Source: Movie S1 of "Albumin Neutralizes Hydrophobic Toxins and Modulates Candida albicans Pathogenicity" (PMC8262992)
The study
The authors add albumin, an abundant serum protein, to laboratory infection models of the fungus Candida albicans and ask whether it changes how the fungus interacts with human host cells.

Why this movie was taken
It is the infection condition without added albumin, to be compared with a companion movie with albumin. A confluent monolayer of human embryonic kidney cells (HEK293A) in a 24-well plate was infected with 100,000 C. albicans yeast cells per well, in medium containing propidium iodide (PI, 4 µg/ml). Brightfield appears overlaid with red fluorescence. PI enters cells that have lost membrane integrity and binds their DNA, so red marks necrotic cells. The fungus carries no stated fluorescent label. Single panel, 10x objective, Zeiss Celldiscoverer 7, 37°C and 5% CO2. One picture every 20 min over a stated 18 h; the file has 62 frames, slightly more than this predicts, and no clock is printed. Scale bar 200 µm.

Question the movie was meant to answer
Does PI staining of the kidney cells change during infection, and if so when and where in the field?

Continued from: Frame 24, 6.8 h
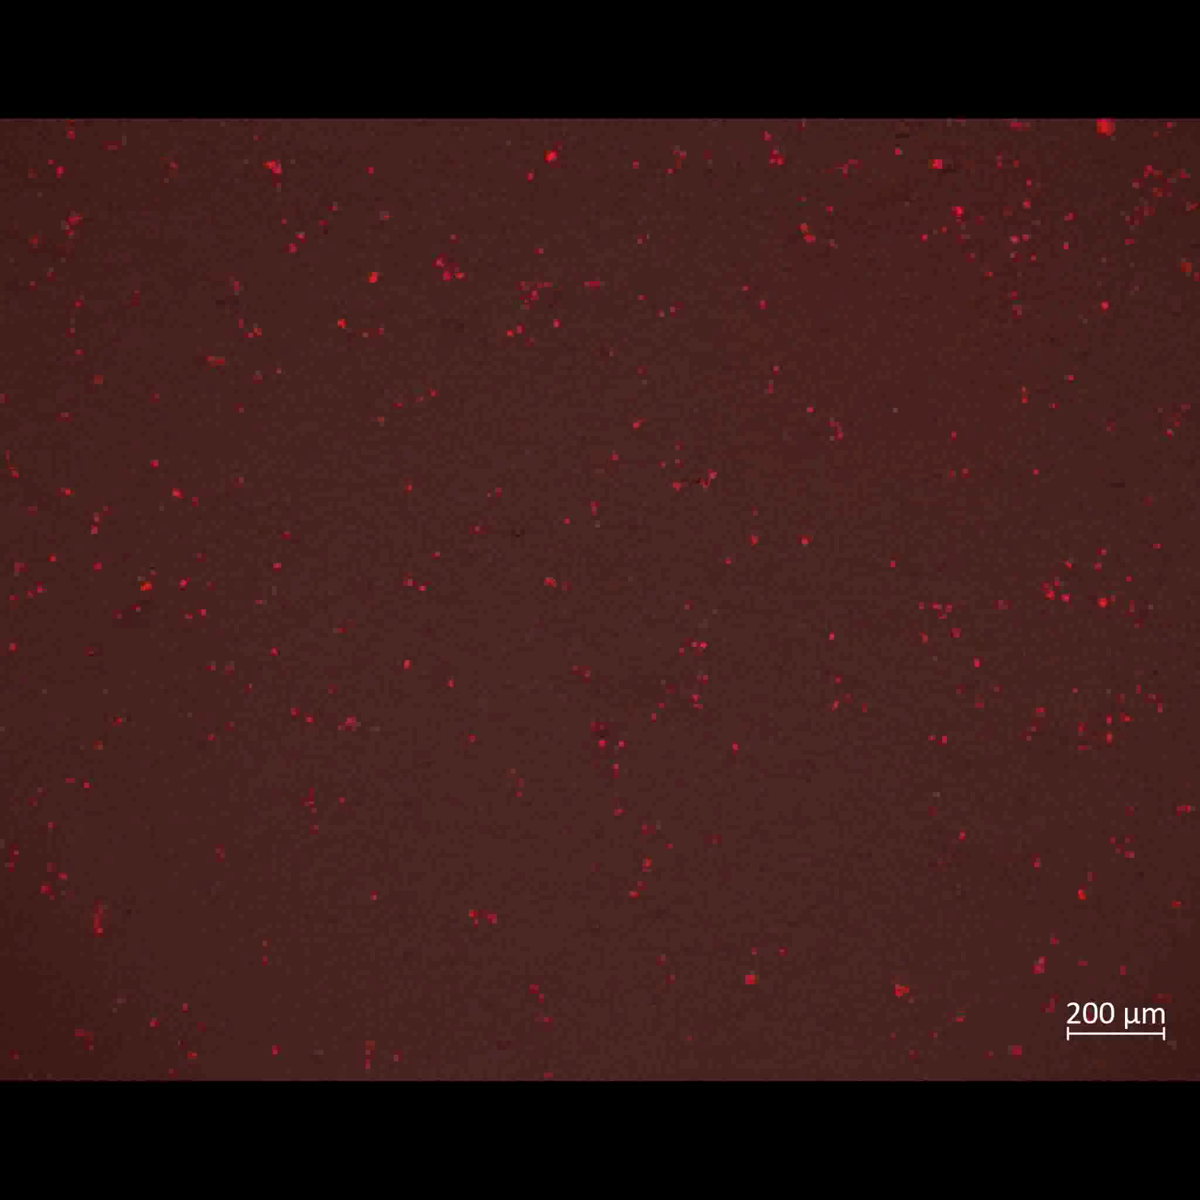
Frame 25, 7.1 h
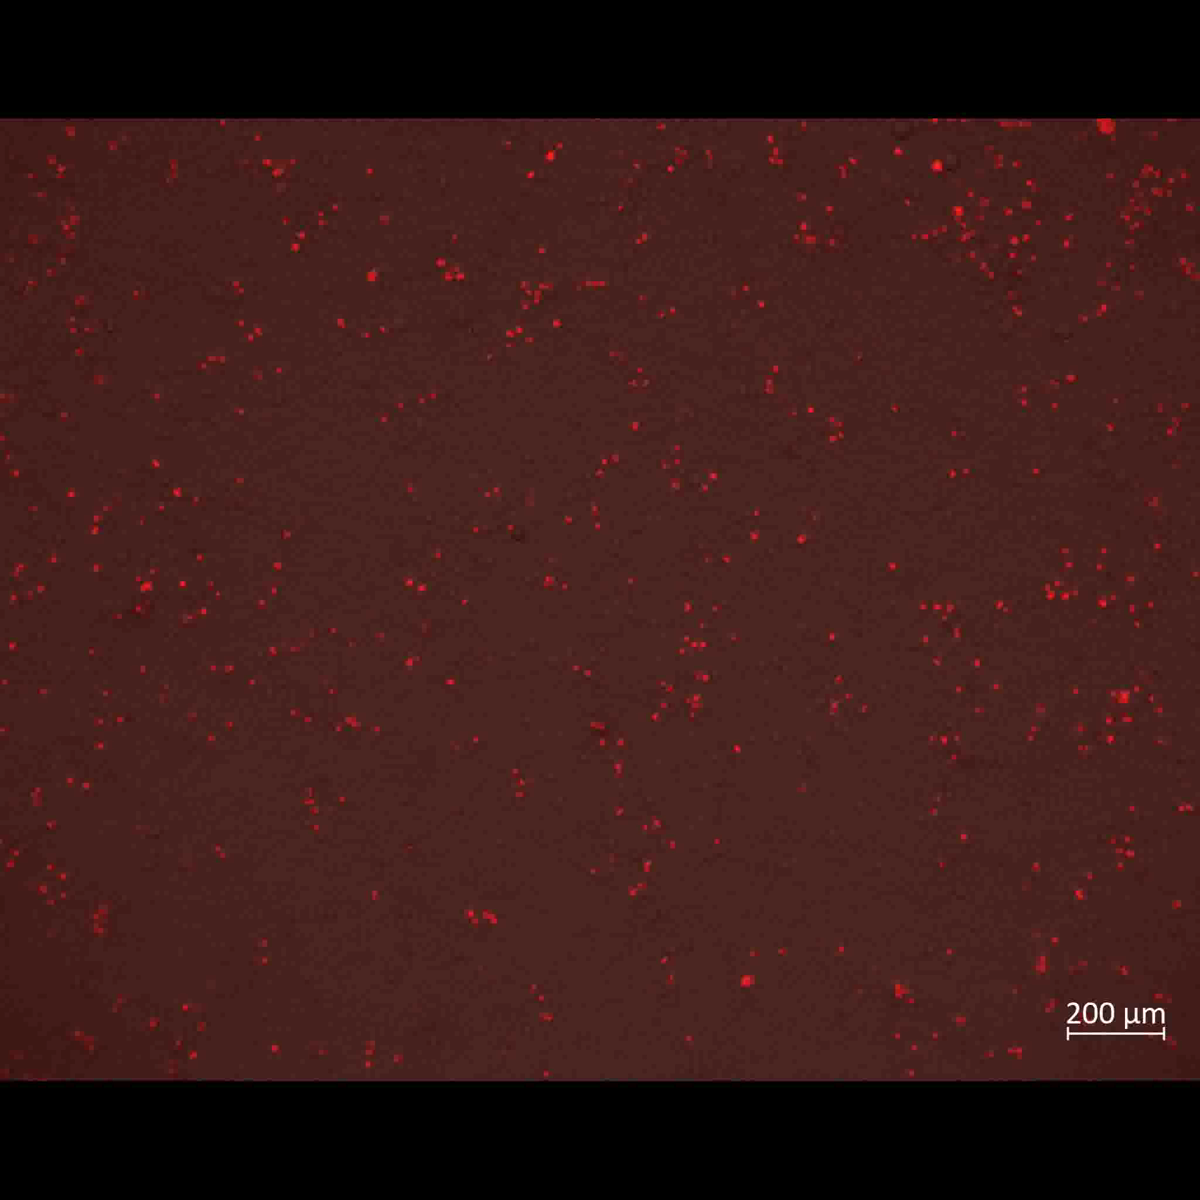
The kidney sheet now shows about 450-500 PI-positive cells, up from about 350, but most of this jump is probably a backlog of earlier deaths rather than a burst within 20 min. The video re-encodes the whole picture here: nuclei that were already stained brighten by about a quarter, and more than a third of the newly counted ones were faintly present a step before. The preceding steps added only 30-45 cells each, which is the better estimate of the current pace.

The crisper view shows how deaths are arranged. They thicken existing neighbourhoods, especially in the dense upper-right region, where nuclei form clusters and short rows up to about 100 µm long. Such rows are what filaments growing under or through successive cells would probably leave, but the cells in a row need not have failed together, and chance alignment or damage passed between neighbours could also produce them. Hyphae remain unresolved.

Sparse patches in the lower centre persist, so about 95% of the sheet probably still excludes PI, with no sheet-wide front.

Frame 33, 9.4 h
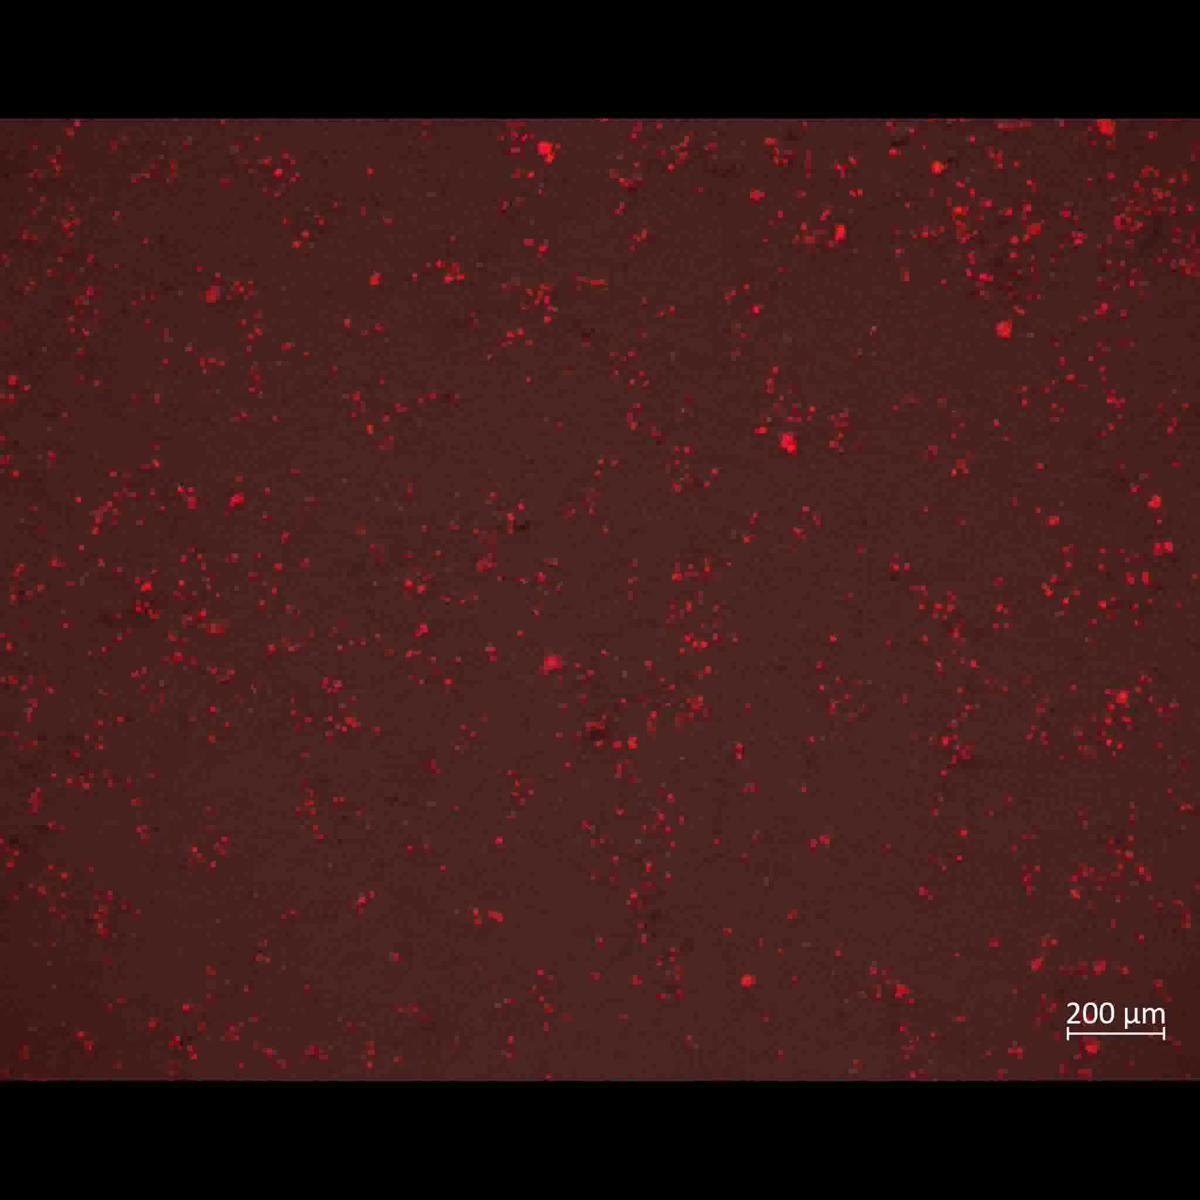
The kidney sheet is losing cells about twice as fast as before: PI-positive spots rise from roughly 450-500 to about 1,000, most sharply after 8.0 h. Existing death neighbourhoods thicken and begin to merge, especially in the dense upper-right region and along the left side, while scattered cells between them also become leaky. Roughly 10% of the sheet may now be dead. Evenly spread yeast would lie only about 45 µm apart, so the persistent sparse patches suggest clumped fungi or uneven host resistance. Elongating hyphae contacting more cells, with accumulating candidalysin, would probably explain the acceleration.

Several PI-positive bodies about 30-40 µm wide, larger than one nucleus, also appear where few or no dead cells lay. One is faint at 7.4 h, bright by 7.7 h, then stays put; others follow at about 8.6-9.1 h. These are probably clumps of dying cells that rounded up or detached and settled.

Darker texture develops around the upper-right deaths, perhaps hyphae or rounded cells, but individual filaments remain unresolved.

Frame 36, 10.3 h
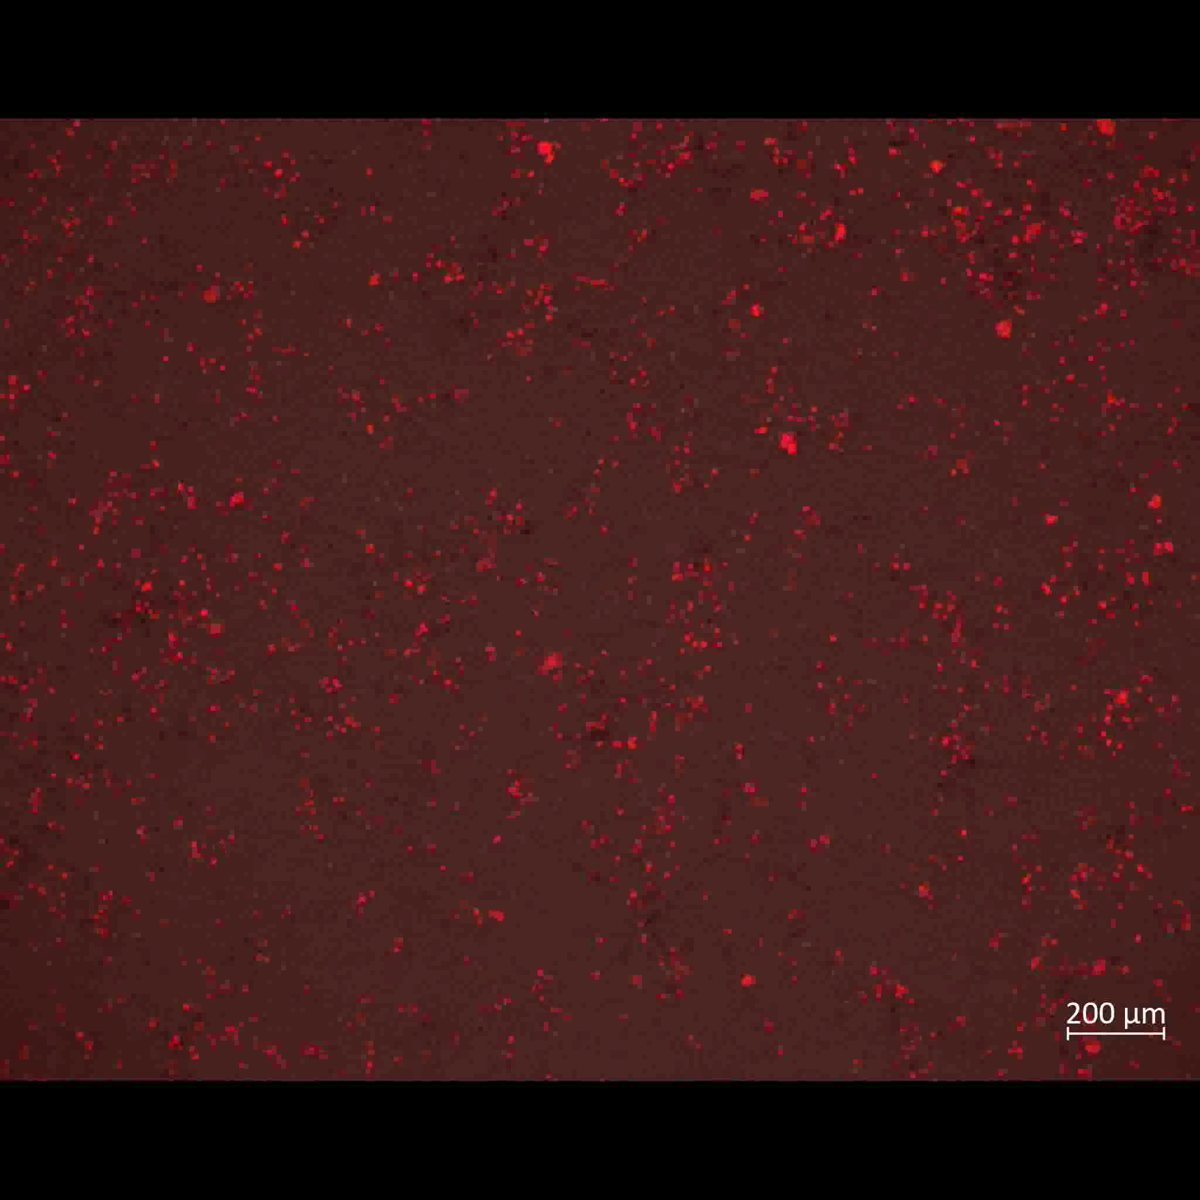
Kidney cells keep losing membrane integrity at about the pace reached late in the previous interval, without clear further acceleration. PI-positive spots rise from about 1,000 to perhaps 1,200-1,300, with similar gains of roughly 70-100 cells at each step. That suggests about 12-13% of the sheet is dead. Many new nuclei are dim, as expected if their membranes have only recently become leaky, though video compression also mutes faint nuclei here.

New deaths mainly fill gaps inside and beside existing neighbourhoods, notably at the upper right and along the left side. Dead cells also accumulate in thinly affected areas, but several sparse patches still mostly exclude PI. Damage therefore probably depends on local fungal contact and toxin concentration more than on a toxin level shared through the medium, although uneven host repair could contribute.

Most large PI-positive bodies stay put, so these dying clumps probably remain attached or settled. The dark texture among the upper-right deaths persists, but hyphae remain unresolved.

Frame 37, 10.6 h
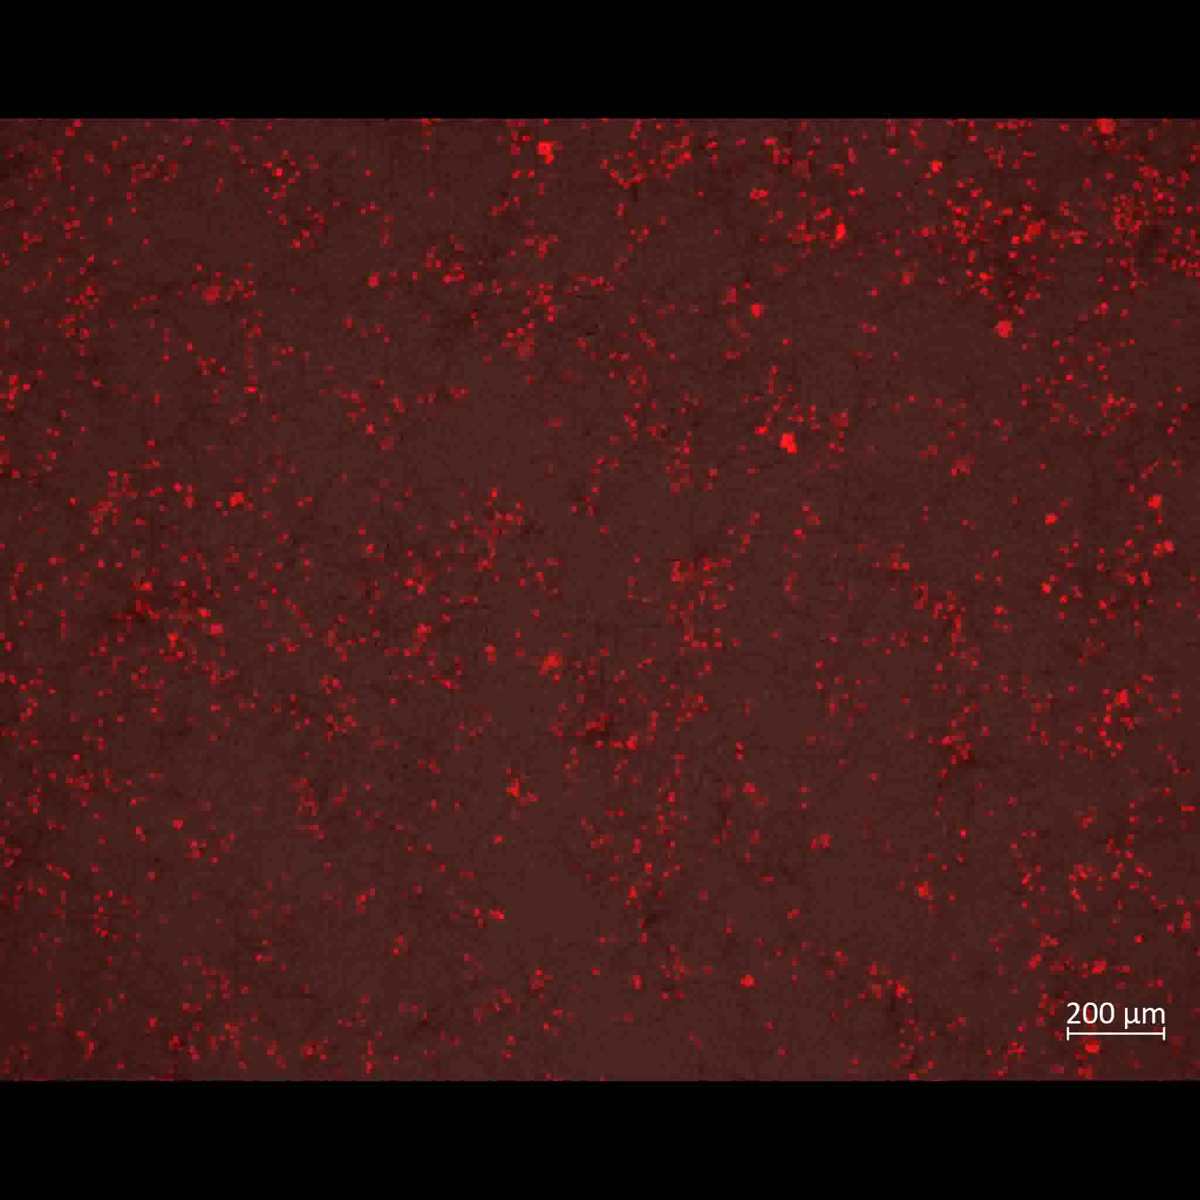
The sheet now shows about 1,450-1,600 PI-positive cells, but much of the jump from 1,200-1,300 is probably death that built up over the preceding hours. The video re-encodes the picture here, stained nuclei brighten by about a fifth, and more than half of the newly counted ones were already faintly present at 10.3 h. One step therefore cannot show whether death is accelerating. Since the equally crisp view at 7.1 h, the sheet has gained about 1,000-1,100 dead cells, far more than in the 3.5 h before that.

The groups in the upper centre and middle of the sheet are seen to hold short, irregular strings of dead nuclei that partly bridge neighbouring clusters. Filaments running under or through successive cells would probably leave such strings, though cells failing beside leaky neighbours could too. Darker texture is clear around several death groups, including those at the upper centre and left, which fits hyphal growth or rounding host cells; no individual filament is resolved.

Patches in the lower centre and upper left still largely exclude PI, so damage remains local, with roughly 15% of the sheet probably dead.

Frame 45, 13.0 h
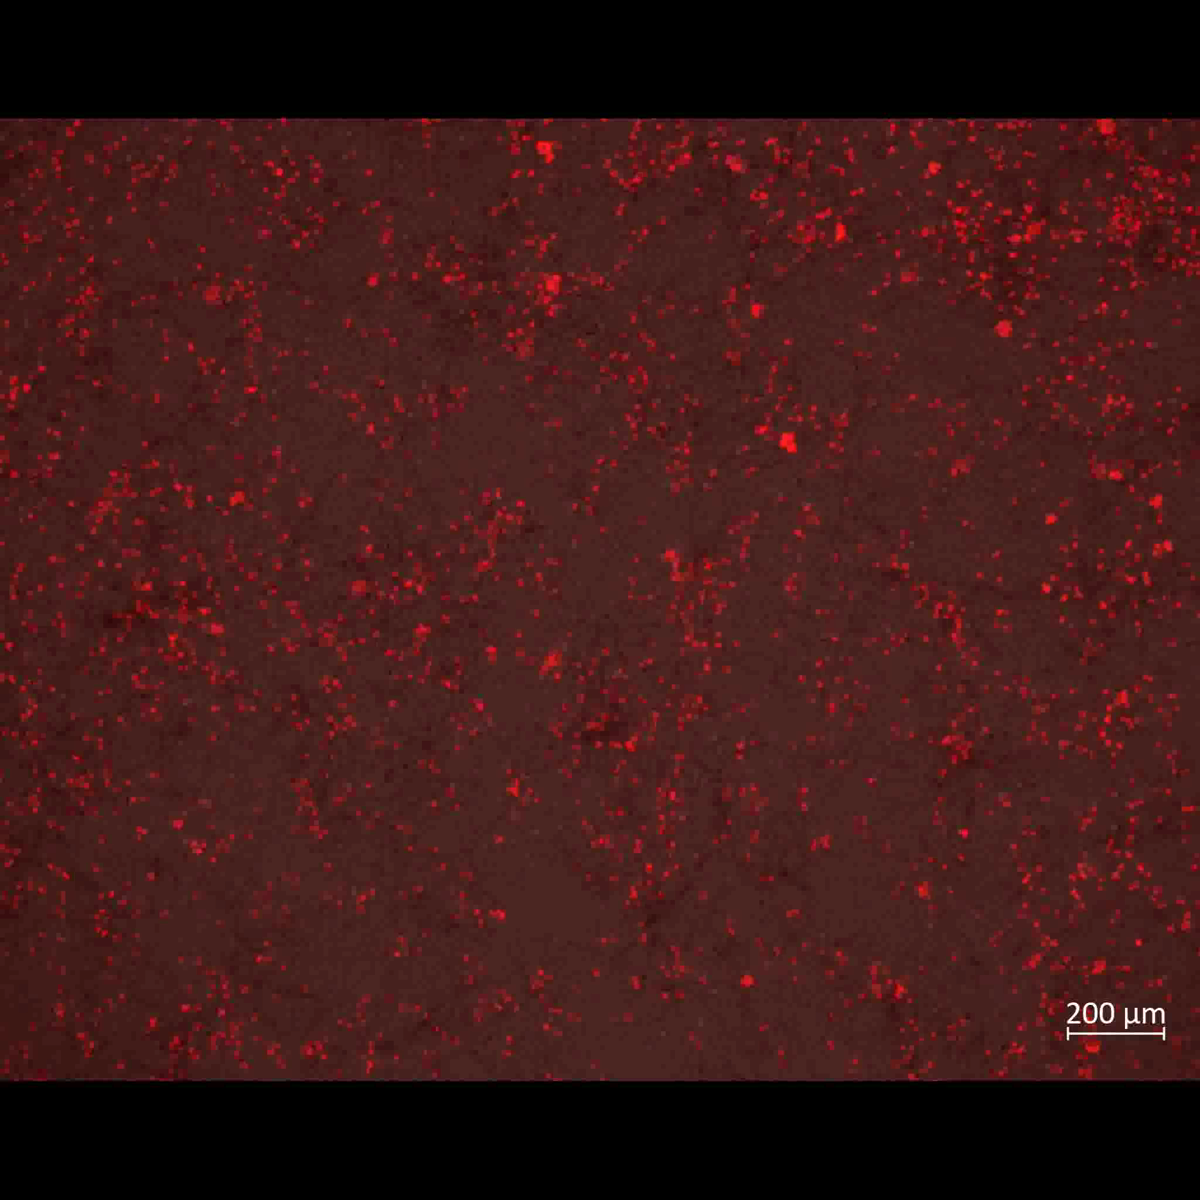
The kidney sheet is still losing cells, but newly PI-positive spots now accumulate more slowly: to perhaps 1,600-1,800, from about 1,450-1,600, over 2.4 h, so roughly 17% of the sheet has died. That is about 25 cells per step, against 70-100 just before 10.6 h. Compression hides dim nuclei and exaggerates the slowing, but it worked equally after 7.1 h, when the count still climbed fast, so the slowing is probably partly real. The most exposed cells may already have died. Loss of DNA or dye is a poor explanation, because fewer than 1% of the nuclei stained at 10.6 h disappear.

Several larger PI-positive bodies form, including one in the upper-centre death group by 11.8 h and one near the right side by 12.7 h. They then stay put, and are probably dying cells rounding up together. Darker texture thickens around the upper-centre group, near the middle and at the left, where dead nuclei are already dense. Expanding hyphal mats would probably produce this, although rounded cells and debris could contribute.

The lower-centre and upper-left patches remain relatively spared, which continues to favour local fungal injury over a uniform toxin or starvation effect.

